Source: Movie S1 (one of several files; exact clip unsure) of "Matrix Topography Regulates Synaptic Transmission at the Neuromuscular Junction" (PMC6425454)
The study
The authors grow mouse myoblasts (primary or the C2C12 line) into myotubes on Matrigel-coated poly(urethane acrylate) that is flat or has grooves 200 or 1600 nm wide. Mouse cortical neural stem cells are then placed on top as neurospheres and cocultured for about 7 days. Control cultures have myotubes without neural stem cells.

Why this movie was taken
It is probably part of the functional test, in which cultures are filmed while exposed to glutamate (an excitatory neurotransmitter) or curare (a blocker of acetylcholine receptors). Which drug, substrate and muscle cell type, and whether neural cells are present, are not known for this file. Single panel, light microscopy on an inverted microscope with no fluorescent marker described; the pink tint is not a reporter. Recorded at 30 fps according to the methods; many frames are repeats. A small clock is at top right. No scale bar.

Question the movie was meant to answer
Do the myotubes move, where in the field, and does any movement change during the recording?

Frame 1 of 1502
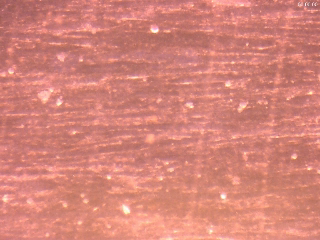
The culture is a sheet of skeletal myotubes, multinucleated fibres made when myoblasts fuse end to end, and here they lie densely packed and nearly parallel along one axis across the field. Such long-range order would fit myoblasts guided by a grooved substrate before fusing, though crowded myotubes can also align locally on flat surfaces, so the frame does not settle which was used. Small rounded, refractile cells sit singly or in clumps on the sheet; they are probably loosely attached, unfused or dying cells, and some could be neural. No large neurosphere is evident, and thin neurites would be hard to resolve in this unlabelled view, so innervation remains open.

In a working junction, glutamate excites the neurons, motor-type endings release acetylcholine, and receptors on the myotube depolarise it; calcium released from the sarcoplasmic reticulum then lets myosin pull on actin, and the fibre shortens. Curare blocks those receptors and should stop nerve-driven twitching, whereas contractions that myotubes generate themselves would be expected to persist. The recording probably tests one of these drugs. For now the sheet looks continuous and attached, with no obvious gaps torn by contraction, but a single frame cannot show whether any myotube is twitching or at rest.

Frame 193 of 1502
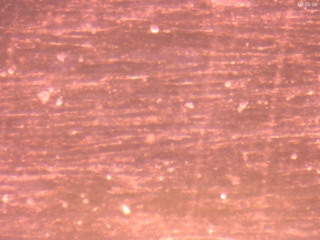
The myotubes stay mechanically quiet over these first six seconds by the movie's clock: no fibre visibly shortens, bends or pulls on its neighbours. The rounded cells on the sheet act as natural position markers, and they keep the same spacing from one another and from the fibres beneath. The slight softening of fine texture after the first frame is compression, not a change in the cells.

This argues against a contraction that builds up during these seconds, in which rising calcium would let myosin pull the fibres shorter. It cannot exclude a contracture already present at the start, although the fibres look long and attached, nor single twitches, since a cultured myotube can contract and relax in well under a second, between the moments compared here. The quiet could mean that no nerve drive is reaching the fibres, that receptors are blocked, that the myotubes are too immature to contract, or simply that this is a baseline before any drug. The rounded cells also do not drift, so there is no sign yet of fluid being added.

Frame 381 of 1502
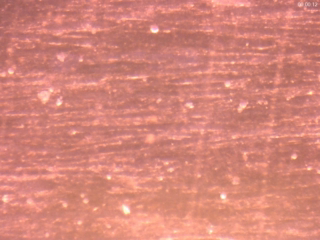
The myotubes remain at rest from 6 to 12 seconds on the movie's clock. At moments about a second apart, no fibre is caught shortened, and the rounded cells keep their places, including the small clump riding on the fibres mid-field. In a sheet this tightly packed, a strongly contracting myotube should tug its neighbours and any cells sitting on it, so the fixed spacing argues against slow shortening or a contracture developing anywhere in view. It also makes frequent, large twitching less likely, though brief or very small twitches could still fall between these moments.

The fibres are therefore probably keeping resting calcium low, with few myosin heads pulling on actin. That still does not separate absent nerve drive, blocked receptors, immature contractile machinery or an untreated baseline. Nothing drifts across the sheet, so there is still no sign of a drug being added.

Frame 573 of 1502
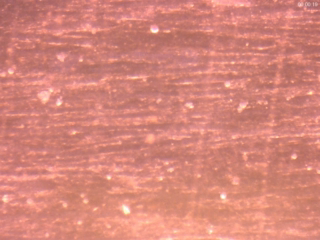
The myotubes stay at rest from 12 to about 19 seconds on the movie's clock, with no visible shortening, bending or detachment. On the side of the sheet where the image varies most, the rounded cell, the neighbouring clump and the fibres beneath them keep the same spacing, so the small differences there are image noise rather than contraction.

Each moment samples many fibres at once. If many were twitching out of step, some should be caught partly shortened, yet none is, which makes widespread, large asynchronous twitching less likely. Rare, tiny or brief synchronous twitches could still be missed. The fibres also do not creep along their length, so any resting tension is probably balanced by their attachments to the Matrigel and to each other. The cause of the quiet is still open, and no drifting cells mark a drug addition.

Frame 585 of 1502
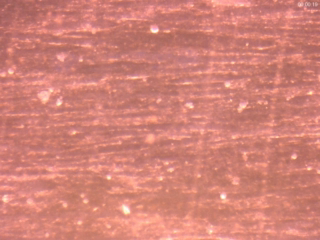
The myotubes still show no contraction in this step of about 0.4 seconds. The fibres along one margin of the sheet keep their course, and the rounded cells on them hold the same spacing. That margin darkens, by up to about 6 percent, but nothing moves with it, so less light is reaching the sheet and the muscle has not shortened.

A shortening fibre would have to drag its own edges and the cells it carries, and those stay in register while the shade falls across them. The step is a weak test for twitches, however: the recording renews its picture only about every 0.4 seconds, so moments within it repeat one image, and a twitch that rose and relaxed in the gap would leave no trace. The shade may come from something passing over the dish, such as a hand or pipette, but that is a guess, because no cell drifts in a current.

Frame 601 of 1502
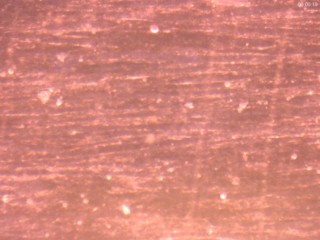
The myotubes stay at rest over this further half second, still within second 19 of the movie's clock. The long fibres along the shaded margin keep their course, and the rounded cells on them neither move apart nor get pulled along, so no shortening is visible. The margin brightens back to almost its earlier level while every cell stays put, which makes the shade a brief dip in the light and not a response of the muscle.

A dip lasting around half a second, stronger toward one side, would fit an object crossing the light path above the dish, possibly a hand or pipette bringing the drug, but this remains a guess. If glutamate or curare has reached the medium, the fibres do not show it yet: none starts to twitch, and there was no visible twitching for a blocker to stop. Loosely attached cells would be the first to shift in a current, and they hold still.

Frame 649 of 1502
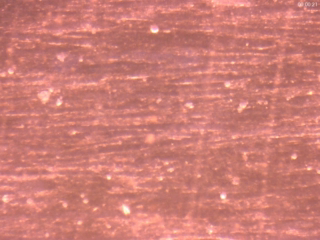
The myotubes stay at rest from about 19 to 21 seconds on the movie's clock: no fibre shortens or bends, and the rounded cells keep their spacing over the sheet. The margin shaded earlier is fully lit for most of this interval and darkens again near its end, this time by up to about 11 percent, without any cell moving. A repeat of the same shade, with full recovery between, favours something interrupting the light over a lasting change in the muscle.

If the cause is a hand or pipette above the dish, which is still a guess, this quiet says little yet about innervation. Glutamate opens its receptors within milliseconds of reaching a neuron, but a drug dropped into still medium can take many seconds or longer to mix down to the cells. Any response could therefore come later. The loosely attached cells still show no current, so drug delivery remains unproven.

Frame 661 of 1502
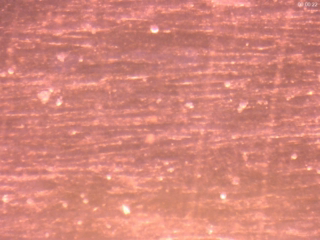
The myotubes are still at rest across this 0.4 second step, as the movie's clock passes from 21 to 22 seconds. Near the shaded margin, the bright rounded cell, the paler clump beside it and the fibres under both keep the same spacing, so no contraction is pulling on them. The light there returns to its usual level, and the cells' outlines are the same in shade and in light. Unlabelled muscle has no reporter that would brighten or dim with calcium, and shortening would have to show as movement, so a passing change in illumination remains the better reading.

The return suggests that whatever blocks the light comes and goes, perhaps a hand or pipette working over the dish, though this is a guess. The loosely attached cells show no current, and no fibre has begun to twitch, so neither drug arrival nor nerve-driven activity is demonstrated. A very brief or small twitch could still be missed.

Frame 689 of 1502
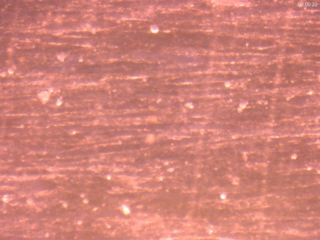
The myotubes stay at rest through this further 0.9 seconds, all within second 22 on the movie's clock. Near the margin of the sheet, the rounded cells, the pale clump and the oblique fibres beneath keep the same spacing in each new picture, roughly 0.4 seconds apart, so no fibre is held shortened. The margin is evenly lit until the end of the interval, when it darkens for a third time, and no cell moves with it. The repeated shading strengthens the view that the light path is being interrupted from outside while the muscle itself stays unchanged.

If a drug is being added, which is still a guess, neither a current nor a contraction shows it. Continued quiet would be expected of fibres lacking nerve drive, but also of blocked or immature ones, and of innervated fibres that glutamate has not yet reached. A brief twitch between pictures could still be missed.

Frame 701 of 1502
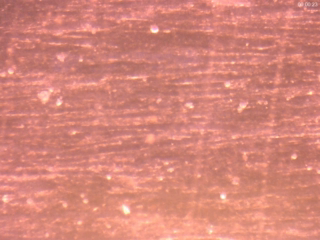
The myotubes still do not contract over this 0.4 second step, as the movie's clock passes from 22 to 23 seconds. Near the margin that was just shaded, the bright rounded cell, the paler clump above it and the fibres around them hold the same spacing, so no fibre is pulling on its neighbours or on the cells it carries.

The light there recovers fully, ending the third brief shade while every cell holds still. The change looks instant, but the recording renews its picture only about every 0.4 seconds, so its true speed is unknown. A muscle that changed the light by shortening or swelling would have to move or change outline, so something crossing the light path remains the better explanation. If someone is working over the dish, which is a guess, the loosely attached cells show no current from it. Whether the fibres lack nerve drive, are blocked or are immature is still open, and a very small or brief twitch could be missed.

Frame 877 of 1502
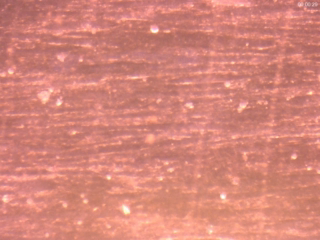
The myotubes stay at rest from 23 to 29 seconds on the movie's clock, with no fibre caught shortened at moments about a second apart. On the far side of the sheet, the rounded cell, the two small clumps and the fibres they sit on keep the same spacing, so no slow contraction or contracture develops there. Single brief twitches could fall between these moments.

If the earlier light changes did mark a drug being added, which is still a guess, the fibres show no response several seconds later. That counts only weakly against innervation: a small molecule such as glutamate would need many minutes to diffuse through a millimetre of still medium, so its arrival depends on stirring, and the loosely attached cells show no current. Curare would leave already quiet fibres looking the same, so absent nerve drive, blocked receptors and immature contractile machinery remain unseparated.

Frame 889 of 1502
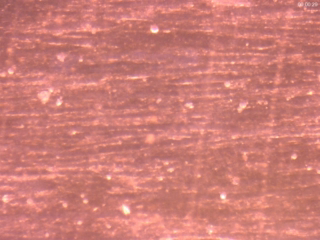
The myotubes remain at rest over this 0.4 second step, with the movie's clock still at 29 seconds. In the middle of the sheet and toward its shaded margin, the bright rounded cell, the smaller cells above it and the fibres they sit on keep the same spacing, so no fibre is held shortened at either moment. With only two moments to compare, a twitch that began and relaxed between them would go unseen.

After six evenly lit seconds the margin darkens again, by up to about 12 percent, without any cell moving. The shade is smooth, uneven across the field and returns with nearly the same shape as before, so something repeatedly entering the light path, perhaps a hand or pipette, fits better than compression. That is still a guess, and with no current among the loosely attached cells it cannot time a drug addition. Without a known addition time, the quiet cannot be called a failed glutamate response or a curare block; it shows only muscle with no visible contraction.

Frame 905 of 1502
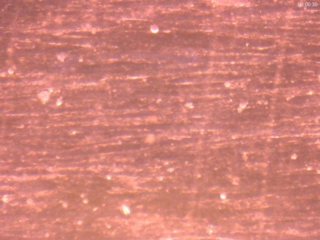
The myotubes stay at rest over this half second, as the movie's clock passes from 29 to 30 seconds. Near the shaded margin, the bright elongated body, the trio of small rounded cells beside it and the fibres around them keep the same spacing, so no fibre is held shortened at either moment. The light there recovers about halfway, again without any cell moving.

By half a minute, the sampled moments also give no sign of spontaneous beating. That is not unusual for muscle alone: C2C12 myotubes hardly contract robustly by themselves in ordinary culture [PMC4650824], and human myotubes grown without nerves stayed still until spinal cord neurons innervated them [PMC7599749]. In that coculture tubocurarine stopped the contractions, so a block of nerve-driven activity could also look like this. Where myotubes instead fire their own action potentials, curare would not be expected to stop them. These fibres are probably either electrically quiet or not yet able to contract visibly. Brief twitches between sampled moments could still be missed, and innervation remains untested by what is seen here.

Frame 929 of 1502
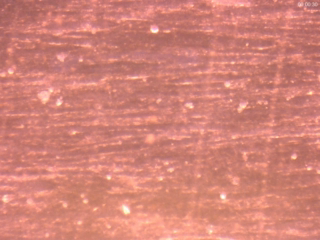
The myotubes stay at rest over this 0.8 second step, all within second 30 on the movie's clock. Near the shaded margin, the bright rounded cell, the paler clump above it and the long fibres beyond keep the same spacing in each new picture, so no fibre is held shortened. The pictures are renewed only about every 0.4 seconds, so a twitch of a few tenths of a second could fall wholly between them.

The margin first returns to full light and then begins to darken again, with no cell moving. The shade is smooth and strongest toward one edge of the field, as expected if something partly blocks the light from outside. It is not a muscle response, and with the loosely attached cells holding still, it cannot date a drug addition.

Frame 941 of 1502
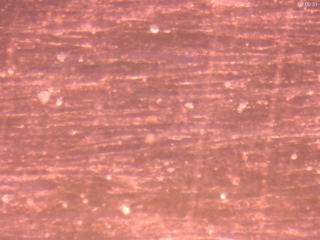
The myotubes stay at rest over this 0.4 second step, as the movie's clock passes from 30 to 31 seconds. Near the margin, the bright elongated body, the small rounded cells above it and the fibres between them keep the same spacing, so no myotube is caught shortened or pulling on its neighbours. The shade deepens further and now dims the rest of the sheet a little too. That change arrives with a single new picture, so its true speed cannot be read.

The muscle could not readily produce this change while holding still, because a contraction strong enough to alter how the sheet passes light should also displace the cells riding on it. The quiet still does not show whether the fibres lack nerve drive, are blocked or are immature, and a twitch that is very small or falls between the sampled moments could be missed.

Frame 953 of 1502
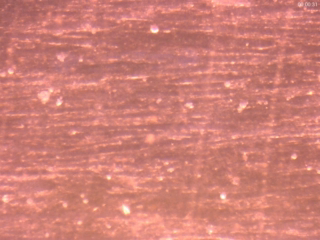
The myotubes show no contraction over this 0.4 second step, all within second 31 on the movie's clock. In the middle of the sheet, the small clump, the rounded cell near it and the bright fibre edge above them hold the same spacing. This is little evidence, because the recording shows almost a single image throughout the step and so cannot reveal a fibre shortening and relaxing within it. The sheet stays shaded, and the muscle looks no different from when it was fully lit, which again separates the light change from contraction.

The fibres are probably still holding calcium in the sarcoplasmic reticulum, leaving few myosin heads to pull on actin, although calcium itself is not visible without a reporter. Nothing new distinguishes missing nerve drive, blocked receptors or immature contractile machinery.

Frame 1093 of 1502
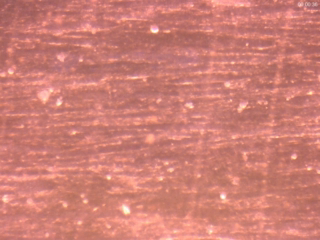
The rounded cells are not all inert, although the myotubes beneath them stay at rest from 31 to 36 seconds on the movie's clock. From about 34 seconds the largest pale clump, next to a small refractile cell, pushes out one side, and the bulge is most prominent at the end of the interval. The bulge is small, less than a tenth of the clump's length, while the refractile neighbour and the fibres around it keep their places. This is therefore a local change in the clump and not a contraction transmitted through the sheet.

It could be a bleb, in which the contractile actomyosin cortex builds internal pressure that drives the membrane outward [PMC3989058], or loosely held cells shifting within the clump; the image cannot separate these. The fibres return to the same positions in each new picture, with no gradual slippage, although brief twitches could fall between pictures. The whole sheet stays shaded through nearly all of this time, most strongly at one margin, and that shading does not move the fibres.

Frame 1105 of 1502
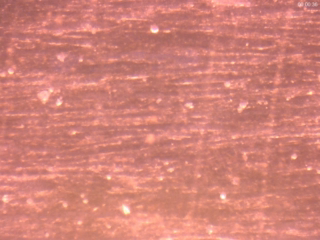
The largest pale clump begins to draw its bulge back over this 0.4 second step, with the movie's clock still at 36 seconds, while the myotubes stay at rest. The single rounded cell, the trio near it, the bright elongated body and the oblique fibres above them all keep the same spacing, so no myotube is held shortened at either moment. The retraction is confined to the clump. It would fit a bleb whose new actin cortex is pulling the membrane back [PMC3989058], although retraction within seconds and the coarse image leave cells shifting in the clump just as possible.

The shade over the sheet starts to lift, and no fibre edge moves with it. A twitch that began and relaxed within the step would leave the cells where they started, and two moments cannot exclude it. The fibres are probably still relaxed, and the reason, whether missing nerve drive, blocked receptors or immature contractile machinery, stays open.

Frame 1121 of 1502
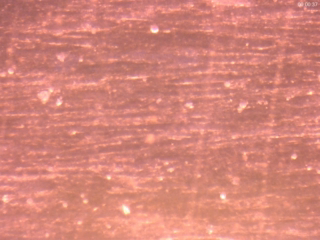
The largest pale clump finishes withdrawing its bulge over this half second, as the movie's clock passes from 36 to 37 seconds, and the myotubes stay at rest. Near the margin, the bright rounded cell, the paler clump above it and the long fibres on either side keep nearly the same spacing, so no myotube is held shortened at either moment. With only two moments to compare, a twitch that began and relaxed between them would be missed.

The light returns almost to its level before the shading, ending a shaded spell of about six seconds, and no fibre moves with it. The clump bulged well after this spell began, so the shade alone did not produce its outline change; whether both followed some disturbance of the dish is unknown. The other loosely attached cells show no current, which leaves any drug addition undated. The fibres are probably still relaxed, and the quiet still fits missing nerve drive, blocked receptors or immature contractile machinery.

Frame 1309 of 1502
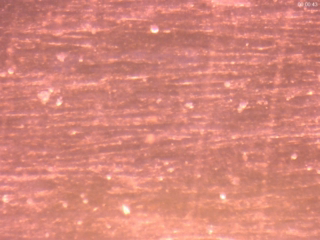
The myotubes show no contraction from 37 to 43 seconds on the movie's clock, but a few of the cells resting on them keep adjusting. Early in this interval the bright rounded cell shifts slightly along the fibres and its outline becomes a little oblique, and the edge of the largest pale clump settles slightly inside where it was before it bulged. Each change is only a small fraction of a cell's width. The long fibres around them hold their positions at moments about a second apart, so the muscle has not carried these cells along.

Shape changes in the cells themselves, driven by their actin cortex, or slow rolling on a loose attachment could both explain this, and nothing here separates them. A current is less likely, because most other rounded cells stay put. No slow shortening or relaxation develops in the fibres, which look long and attached and not bunched or torn loose, so low resting calcium remains the likelier state, though calcium is not visible here. Brief twitches could fall between these moments, and the recording still cannot separate absent nerve drive, blocked receptors and immature contractile machinery.

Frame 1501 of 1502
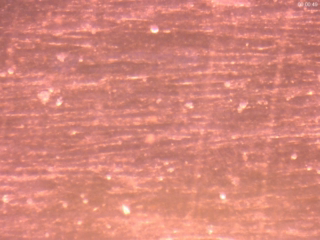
The myotubes end the recording as they began, with no visible contraction from 43 to 49 seconds on the movie's clock. In the middle of the sheet, the bright fibre edges, the pale rounded body and the small cells between them keep the same spacing at moments about a second apart, so no fibre slowly shortens, relaxes or slips on its attachments. The bright rounded cell and the largest pale clump, which had shifted slightly earlier, keep their new outlines without springing back, unlike cells displaced by a twitching fibre.

Over the whole movie, no movement was seen starting, stopping or settling in the fibres of any part of the sheet; only a few rounded cells changed. The fibres are probably relaxed, with too little calcium-triggered myosin activity to shorten them visibly. This would fit muscle without effective nerve drive, a curare block or immature contractile machinery, and the recording alone cannot choose among them. Twitches that rise and relax within the 0.4 seconds between new pictures could have been missed, but regular beating should not have escaped every one of them.

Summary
The culture is a dense sheet of nearly parallel myotubes, multinucleated fibres formed by myoblast fusion, carrying scattered rounded cells. In a working junction, glutamate excites neurons, their endings release acetylcholine, and the depolarised myotube releases stored calcium so that myosin shortens the fibre. Curare blocks the acetylcholine step.

No part of that chain is seen operating here. From 0 to 49 seconds on the movie's clock, no fibre is seen shortening, bending, slipping or detaching. The only cell changes are slight and local: the largest pale clump bulges on one side at about 34 to 36 seconds and withdraws by 37, and a bright rounded cell gradually shifts by a small fraction of its width. Between about 19 and 37 seconds one margin of the sheet darkens several times, briefly at 19, 21, 22 and 29 seconds and then for about six seconds with the whole field dimmed. The light returns to its earlier level each time and no fibre moves. Something may have crossed the light path, but this cannot mark a drug addition.

The fibres are probably relaxed, although calcium is not visible and a steady contracture present from the start is not strictly excluded. Missing nerve drive, receptor block, immature contractile machinery and an untreated baseline all remain possible.

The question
No myotube visibly moves anywhere in the field, and no fibre movement starts, stops or changes during the recording. Frames 1, 601, 877, 953 and 1501 show fibre edges across the sheet in the same positions. By contrast, in another recording from the same paper (file s017, condition not stated), a band of fibre jerks along its own axis about thirty times in a minute and springs back, and tracking picks this up although its picture is also renewed only every 0.3 seconds or so. The same tracking finds no such jerk in any part of this sheet.

The movie answers the question in large part. It argues clearly against shortening that develops during filming and against regular beating like that in the other recording. It cannot exclude rare twitches, because a new picture arrives only about every 0.4 seconds, or movements too small to resolve. It does not show why the fibres are quiet, or which drug or condition applies.

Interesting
1. The myotubes show no visible spontaneous twitching. Muscle grown without nerves often behaves this way: C2C12 myotubes hardly contract robustly by themselves [PMC4650824], and human myotubes began to contract only in coculture with spinal cord, where tubocurarine stopped them and glutamate increased their activity [PMC7599749]. These fibres may be electrically quiet, blocked, or lacking organised sarcomeres (moderate confidence in the quiet, low in its cause). Electrical stimulation with calcium imaging, then α-actinin staining, would separate failed excitation from failed contraction.

2. Faint pale bands cross the fibres nearly at right angles in one part of the sheet. They could be cells or processes lying across the myotubes, folds, or out-of-focus features of the substrate; single 200 or 1600 nm grooves are probably too fine to explain them (low confidence). Focusing through the sheet and staining for neuronal tubulin, myosin and nuclei would identify them.

3. Most rounded cells stay in place for 49 seconds, but a few change outline while the fibres beneath do not move: the clump that bulges and withdraws (frames 1030, 1093 and 1120) and the bright cell that shifts (frames 1120 and 1231). Blebbing, driven by pressure from the actomyosin cortex [PMC3989058], or cells rocking on loose attachments could explain this (good confidence that the changes are local, low in their cause). Faster imaging with a membrane and actin marker and a viability dye would separate living blebs, dying cells and passive rocking.

